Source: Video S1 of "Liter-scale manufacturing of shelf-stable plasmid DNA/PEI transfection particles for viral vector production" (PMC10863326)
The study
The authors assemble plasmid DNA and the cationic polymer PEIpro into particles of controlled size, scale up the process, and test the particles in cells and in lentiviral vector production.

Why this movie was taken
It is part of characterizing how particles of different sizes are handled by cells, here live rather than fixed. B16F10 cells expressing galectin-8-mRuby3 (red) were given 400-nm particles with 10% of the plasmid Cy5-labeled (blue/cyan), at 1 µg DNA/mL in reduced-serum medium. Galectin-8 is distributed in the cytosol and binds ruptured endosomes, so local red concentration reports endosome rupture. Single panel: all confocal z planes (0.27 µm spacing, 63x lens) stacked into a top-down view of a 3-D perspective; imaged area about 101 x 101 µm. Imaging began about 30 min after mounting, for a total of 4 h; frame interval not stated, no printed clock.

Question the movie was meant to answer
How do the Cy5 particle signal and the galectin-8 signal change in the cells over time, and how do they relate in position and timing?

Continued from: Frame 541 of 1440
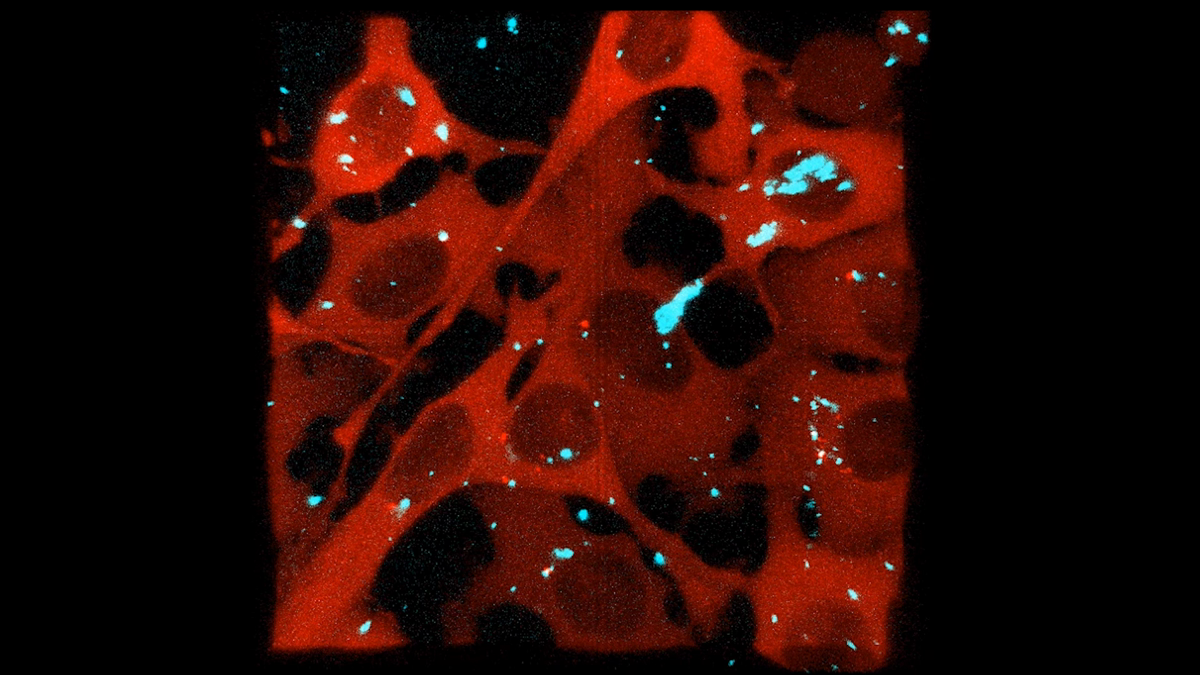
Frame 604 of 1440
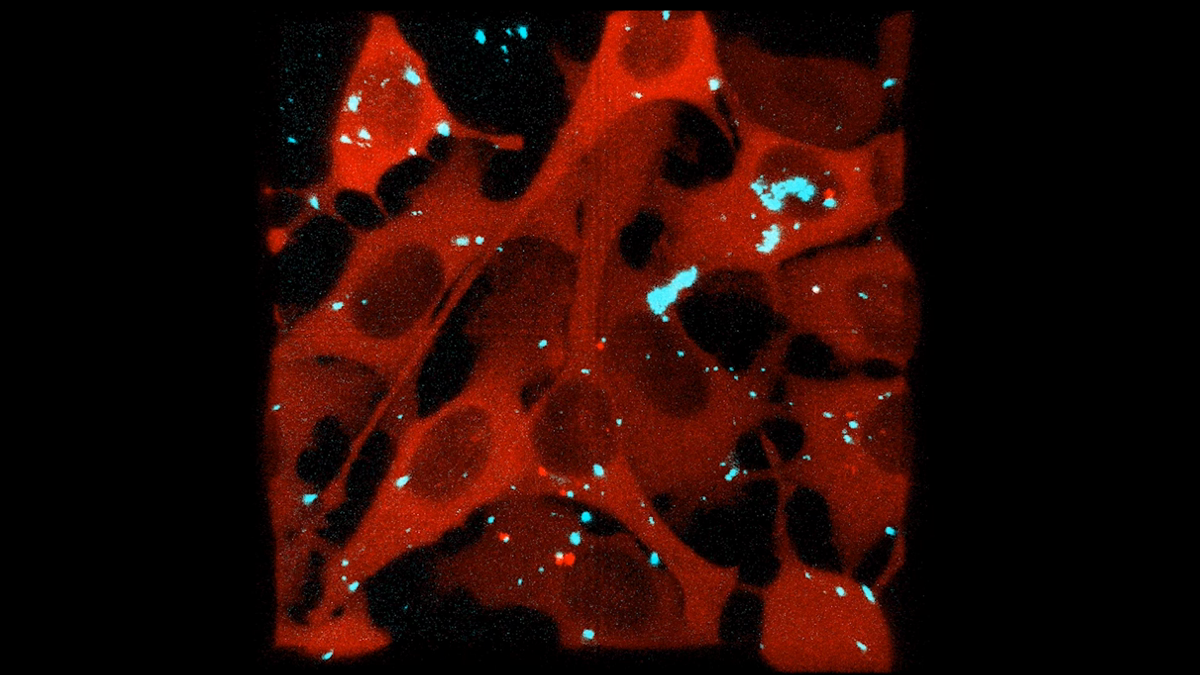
Rupture is escalating in the bottom cell. Galectin-8 there grows from a small patch beside Cy5-DNA into an intense lobed deposit, and another spot forms nearby, so more endosomes, or more membrane of the same ones, have probably torn.

The upper cell now shows galectin-8 beside a Cy5 particle at the folded aggregate's edge, late in the interval. At least this small piece or neighbouring particle was internalized, while the unmarked bulk is probably still outside, perhaps too large to engulf.

Galectin-8 persists unequally. In the cell below the upper-left one, it briefly flanks its particle, then fades, leaving two mostly Cy5-only spots. Near the central nucleus, galectin-8 and Cy5 separate and overlap repeatedly while staying paired, so that particle may still be tethered to torn membrane. The first damaged cell's Cy5 haze persists without clear spread.

The bright cell in the lower-right corner, with particles on it but no galectin-8 foci, pulls in its margins, rounds up and loses its nuclear shadow. Galectin-8 now fills it evenly, as expected if the nuclear envelope has broken down at the start of mitosis. A thin lamella advances into the gap left of centre, so neighbours remain motile.

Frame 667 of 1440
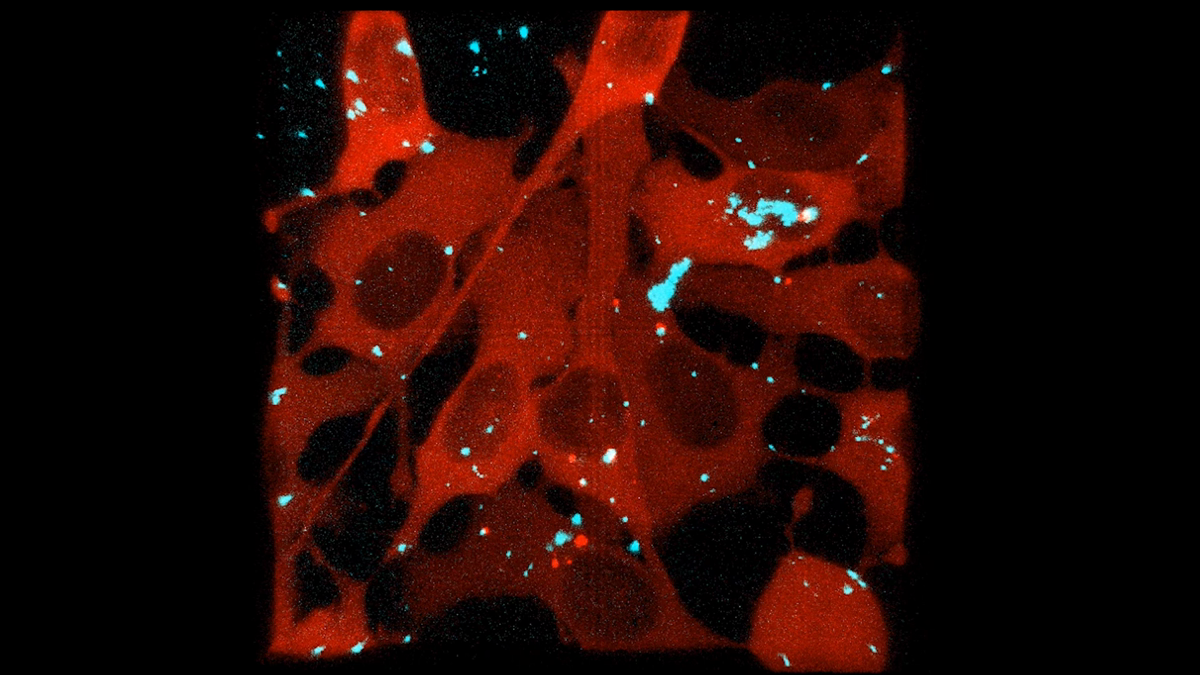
Endosomes keep tearing while older damage sites come apart. In the upper cell, the galectin-8 patch merges with its Cy5-DNA particle into an intense whitish spot that persists, while the bulk of the aggregate stays unmarked. A small particle just below the other aggregate piece, unmarked until late, now carries a galectin-8 cap. One at the first damaged cell's nuclear edge also whitens at the end. Both probably tore recently.

In the bottom cell, galectin-8 and Cy5 coincide for much of the interval, then separate into puncta beside a looser Cy5 cluster, as expected if torn membrane fragments away from its cargo. The right-hand cell's particle also sheds its patch. Near the central nucleus, galectin-8 is finally left without Cy5, so my suggested tether was at most temporary.

The first damaged cell's Cy5 haze is no longer distinct, and no nucleus fills with Cy5, so neither sustained dispersal nor nuclear entry is shown. Particles landing beside the aggregate disappear again, probably without sticking. The lower-right cell stays rounded on thin retraction fibres, with galectin-8 filling it evenly and no nuclear shadow, consistent with mitosis. Its Cy5 particles stay unmarked. Neighbouring cells still spread into gaps.

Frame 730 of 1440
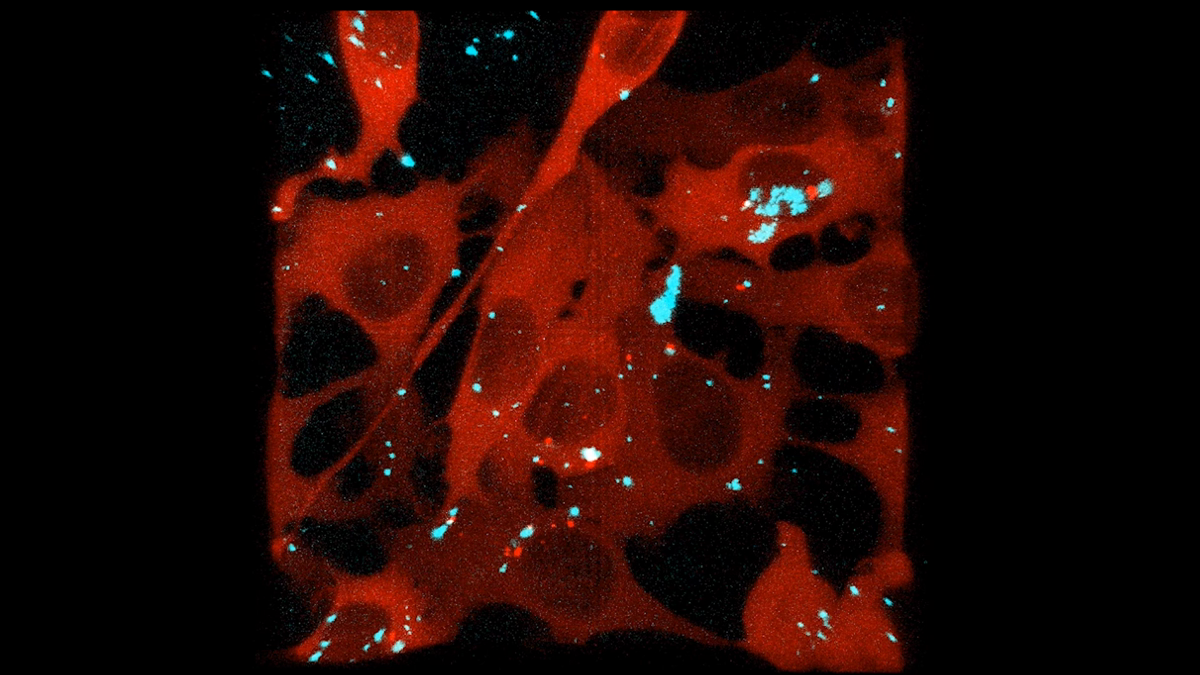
The rounded lower-right cell divides. Within one time step it splits along a cleft into two lobes, each evenly filled with galectin-8. Some Cy5 particles line the cleft and others are shared between the daughters, none with galectin-8. In other cells, transfected plasmid enters nuclei mainly as the envelope reforms at telophase (PMC8776997), so division could give cytosolic DNA an opening. These particles show no sign of rupture.

Damage in the first damaged cell intensifies around the nucleus. The particle that whitened there gains an adjoining galectin-8 patch, then becomes a larger, intense whitish deposit with puncta along the nuclear edge. Probably more of its membrane, or nearby endosomes, has torn.

Elsewhere, damaged membranes and DNA sort independently: the upper cell's galectin-8 separates from its Cy5-DNA particle, and the bottom cell's large deposit breaks into small puncta. In the right-hand cell the two signals overlap, then lie side by side. Both aggregate pieces stay largely unmarked, and Cy5 fills no nucleus.

Along the thin process crossing the left cells, a small particle appears to travel away from the cell body. It shows briefly as a row of dots, as expected if it moved during one z stack, so microtubule transport is possible. Gaps between left-hand cells widen.

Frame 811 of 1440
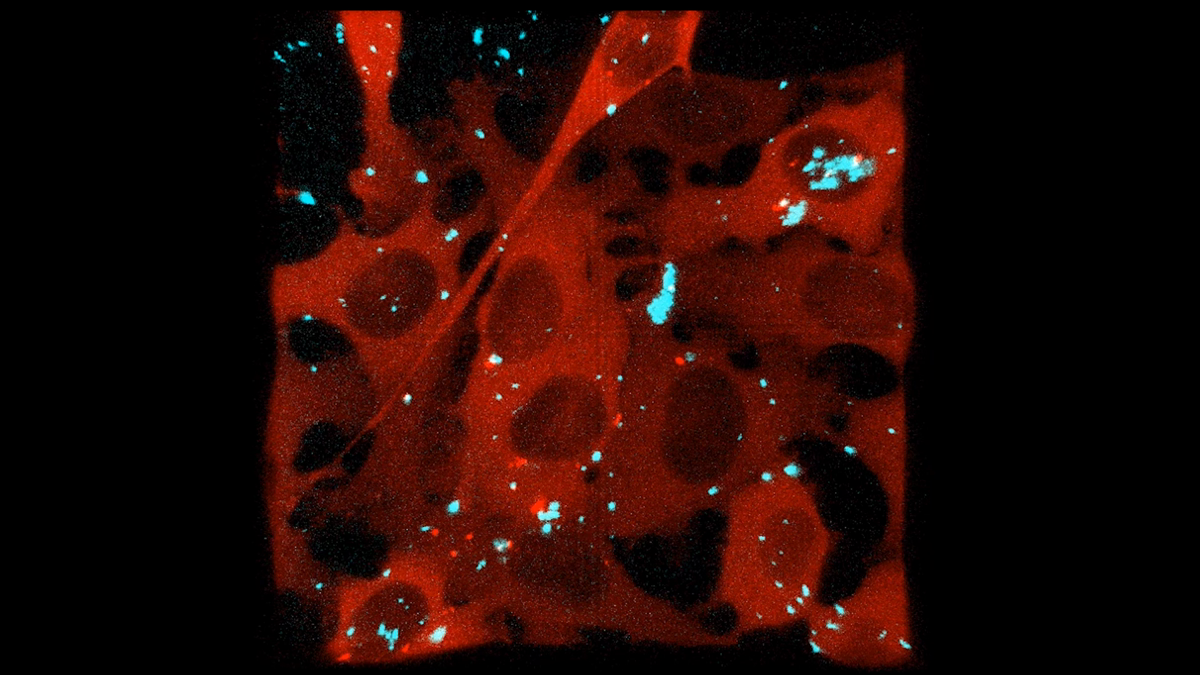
The first damaged cell is sorting torn membrane from its cargo. Its intense perinuclear deposit shrinks early, and galectin-8 then lies beside, rather than over, a looser group of Cy5-DNA spots farther from the nucleus. These probably came from the deposit, although nearby particles could have joined it.

Rupture also reaches a particle beside the adjacent nucleus: Cy5-only at first, it turns whitish late, then carries a galectin-8 patch at its side. In contrast, the right-hand cell loses its galectin-8 patch, consistent with clearance. The lower-left cell forms a brief galectin-8 streak that mostly disperses. One bottom-cell particle becomes pale and grainy, perhaps loosening, but no nucleus fills with Cy5.

In the upper cell, galectin-8 now marks the edges of the fraying aggregate, so pieces are probably being internalized while the bulk remains unmarked.

The two new daughter cells at lower right leave mitosis. The upper one spreads upward and a dark nuclear shadow returns, which shows galectin-8 again excluded from a rebuilt nucleus. The other stays in the corner, with Cy5 particles gathered where the two meet. Neither shows galectin-8 foci. The upper-left cells close their gap with new lamellae.

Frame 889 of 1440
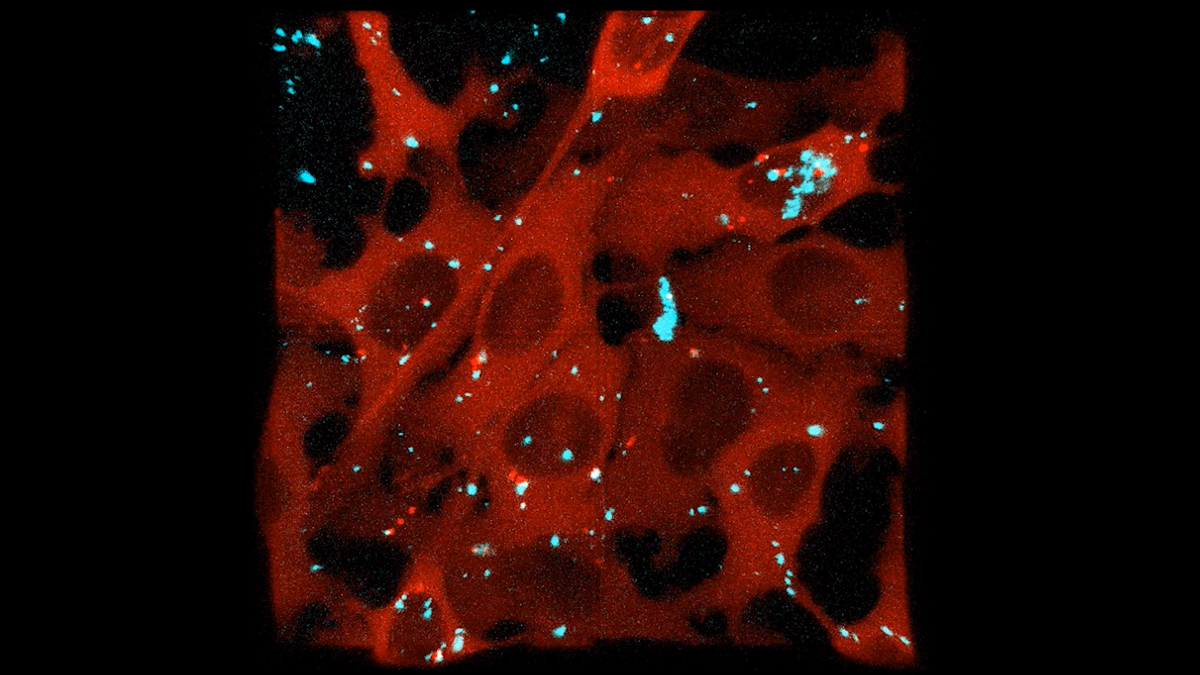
Endosome rupture recurs in the left-hand cell, the one below the upper-left cell, where an earlier galectin-8 patch had faded. A Cy5-DNA particle over its nucleus stays unmarked until midway through the interval, then gains a galectin-8 spot that persists beside it, so this particle was internalized and its endosome probably tore recently.

In the upper cell, the two aggregate pieces rejoin and fray as the cell narrows. Galectin-8 appears at several small particles around the mass and at one site within it, so the cell is probably internalizing it piecemeal. The aggregate piece beside the central nucleus stays compact and unmarked.

The first damaged cell's loosened cargo and galectin-8 condense again, whiten, then separate near the nucleus, so cargo loosening was not a one-way release. Two compact particles arrive over that nucleus without galectin-8 and are probably on the cell surface rather than nuclear DNA.

The daughters of the divided cell draw apart. The upper one, now the main lower-right cell, moves upward and stays joined to its sister by a thin bridge strung with Cy5 particles that probably adhere to its membrane. The top cell's long process thins, and the upper-left gap reopens.

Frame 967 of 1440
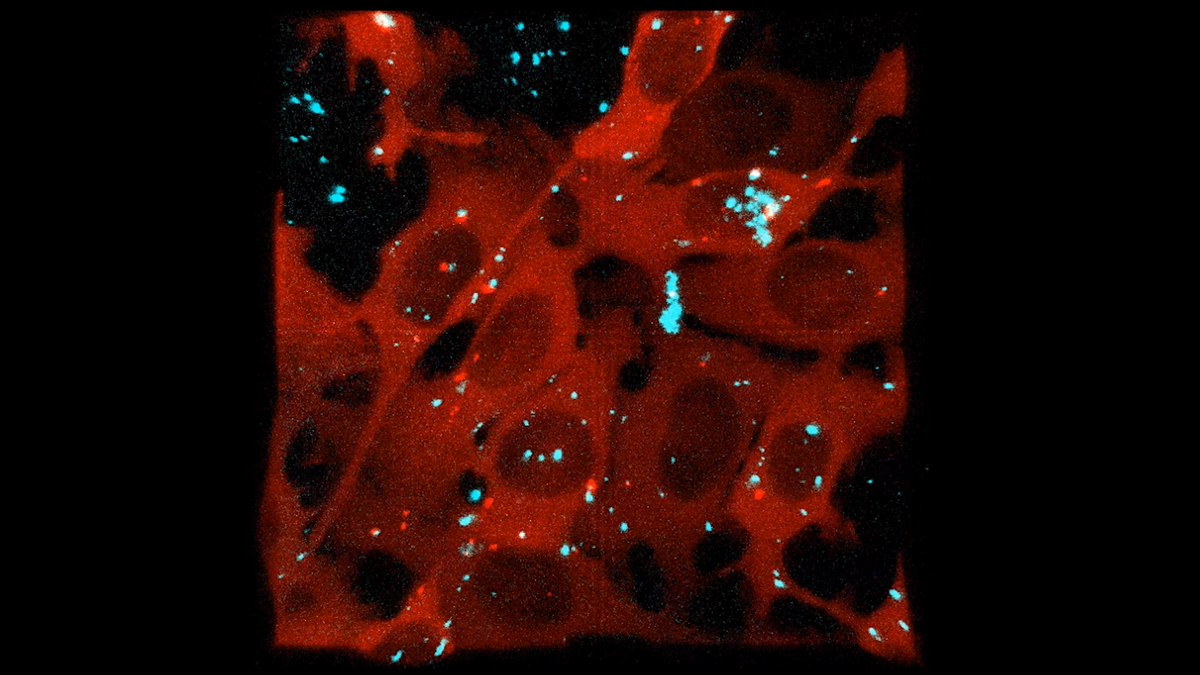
Rupture now advances in three cells, and the left-hand cell shows its sequence clearly. A long Cy5-only particle above its nucleus becomes compact and whitish as galectin-8 overlaps it, then carries a galectin-8 patch at its side. This probably reflects exposed membrane shifting away from cargo. Over the same nucleus, galectin-8 enlarges and separates from Cy5-DNA, which becomes paler and grainier, perhaps loosening. Another patch appears where particles meet the thin process crossing this cell, so their owner is uncertain.

In the lower-right cell, a particle beside the nucleus whitens, then gains a separate galectin-8 patch. The upper-left cell's particle also whitens and travels with the cell as it withdraws, so it is probably internalized.

The upper cell's aggregate gains whitish spots at its edge and interior, supporting piecemeal uptake, while the piece beside the central nucleus remains largely unmarked. Three compact particles now lie over the first damaged cell's nucleus without galectin-8; nuclear entry remains unshown.

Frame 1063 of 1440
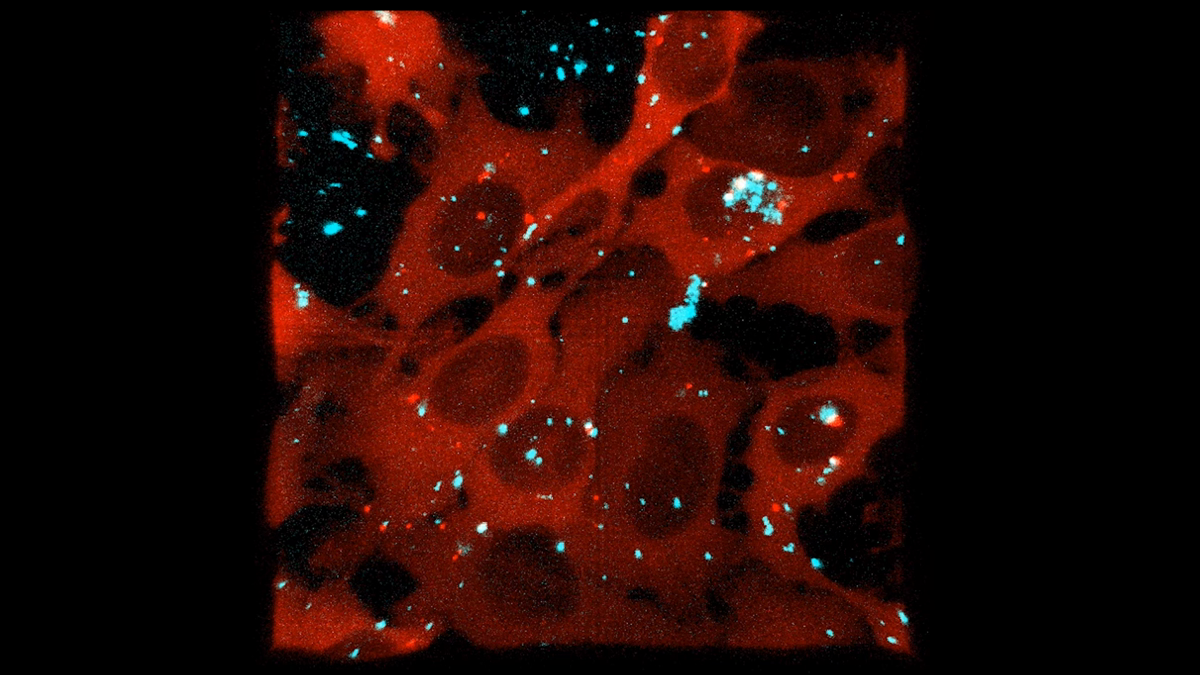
Rupture in the left-hand cell is now followed by visible loosening of its cargo. Beside the galectin-8 patches above and over its nucleus, the Cy5-DNA, compact when it first became galectin-marked, turns pale and grainy. Particle breakup or partial decompaction could explain this, but neither signal spreads through the cell. The patch of uncertain ownership travels with this cell's nucleus as the thin process crossing it withdraws, so it probably belongs here.

The lower-right cell suffers two more ruptures in close succession. A particle at its nuclear edge whitens first; then a large one over the nucleus, long Cy5-only, abruptly gains a galectin-8 patch and looks paler and broader. Both patches persist, so this large particle was internalized, probably above or below the nucleus.

The upper cell's aggregate becomes more compact and gains intense galectin-8 along one edge, strengthening the case for local uptake and rupture. The piece near the central nucleus remains largely unmarked, as do particles coalescing over the first damaged cell's nucleus.

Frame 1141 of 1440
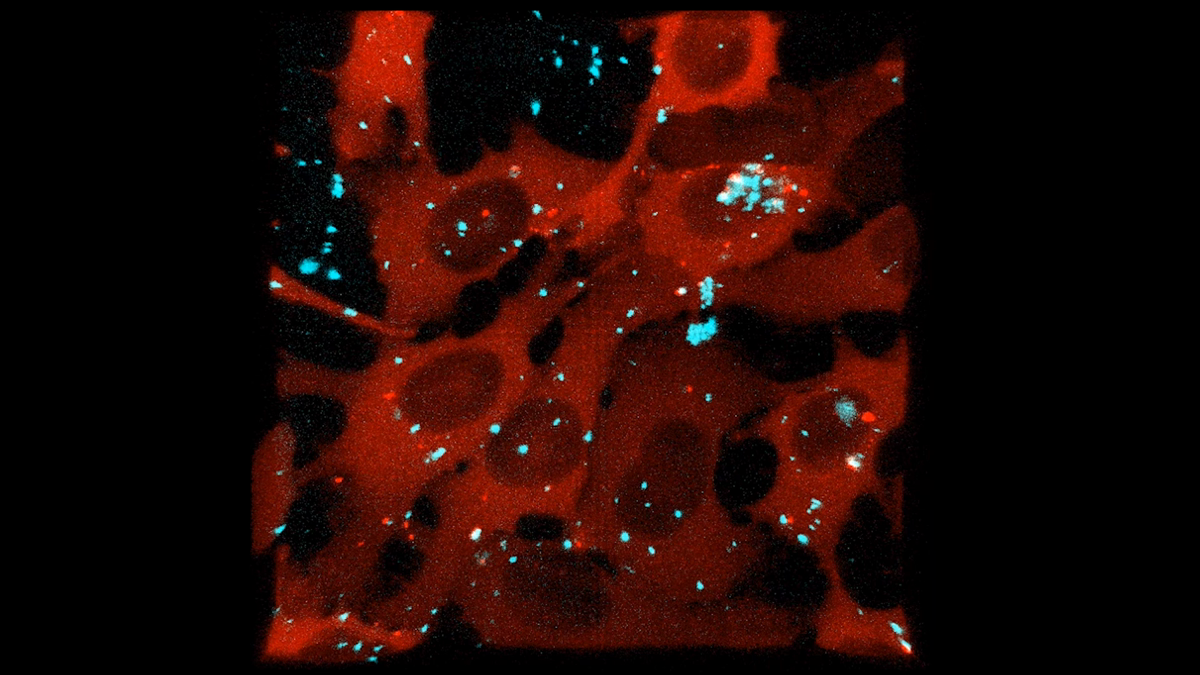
The lower-right cell's ruptured cargo is loosening. Over its nucleus, the large Cy5-DNA particle progressively turns into a pale, grainy cloud while its galectin-8 patch shifts to the nuclear edge. The cloud dims by about a fifth without widening. Partial decompaction or breakup is likely, with torn membrane sorting away, but the cloud stays local, so nuclear entry remains unshown. The neighbouring site stays galectin-rich and whitish, so even endosomes torn close together in time, in one cell, follow different courses.

In the left-hand cell, galectin-8 beside the nucleus breaks into several patches around whitening Cy5, then disperses into puncta; the patch above the nucleus fades, consistent with clearance. A compact particle arriving late over that nucleus carries no galectin-8, so is probably on the surface.

The aggregate piece near the central nucleus is drawn out and nearly splits, and a galectin-marked particle appears beside it late, as one did below it earlier, so some local uptake is likely there too. The upper cell's mass gains more galectin-marked sites. Meanwhile, the top cell withdraws its long process and gathers around its nucleus.

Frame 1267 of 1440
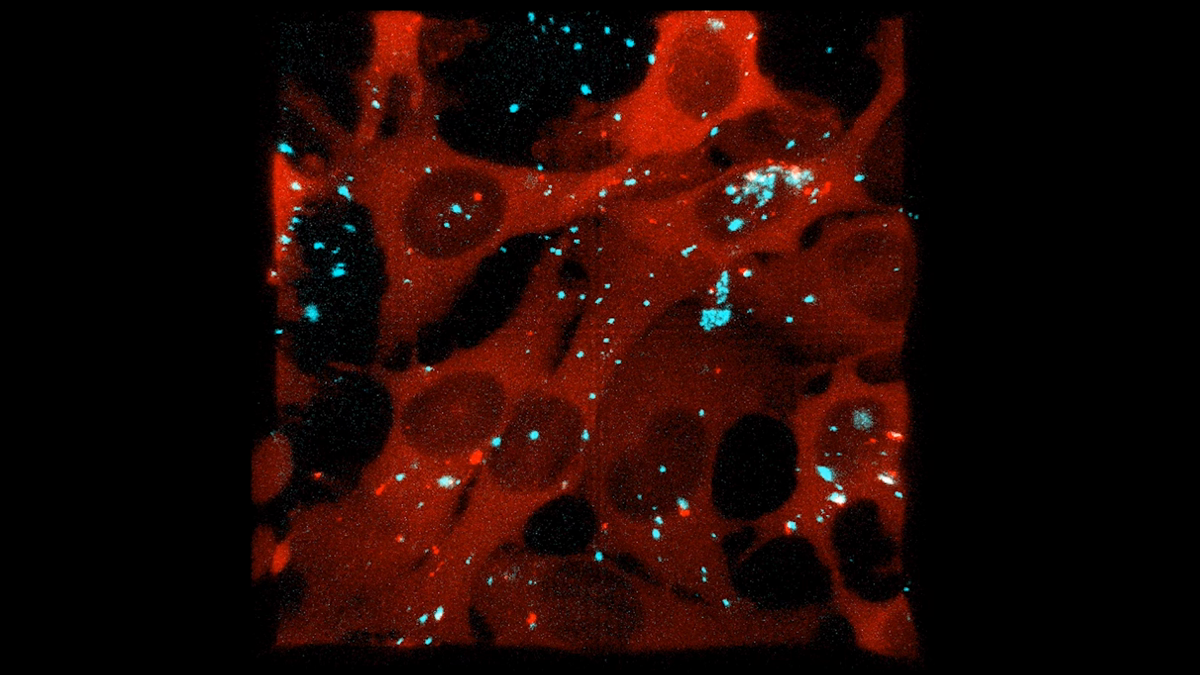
Newly torn endosomes repeat the same sequence in three cells. Just below two adjoining nuclei left of centre, an elongated, mostly unmarked Cy5-DNA particle turns intensely whitish, then ends paler beside a separate galectin-8 patch, so torn membrane again probably moves away from cargo. At the edge of the large nucleus below the compact aggregate, a Cy5-only particle abruptly gains a galectin-8 cap that persists. The lower-right cell gains more galectin-marked particles, both at its outer rim and away from its nucleus. Its grainy Cy5 cloud keeps its size over the nucleus but loses about a quarter of its signal. DNA may be slowly leaving or being degraded, yet no Cy5 visibly fills the nucleus.

Older damage is fading unevenly: galectin-8 beside the left-hand cell's nucleus largely disperses, while the spot over that nucleus persists apart from its Cy5. The upper cell's aggregate frays with galectin-8 along its upper edge; the compact one stays mostly unmarked.

A particle-bearing process at far left withdraws; later, a galectin-8-rich cell margin advances there among settled particles, a probable route for further uptake.

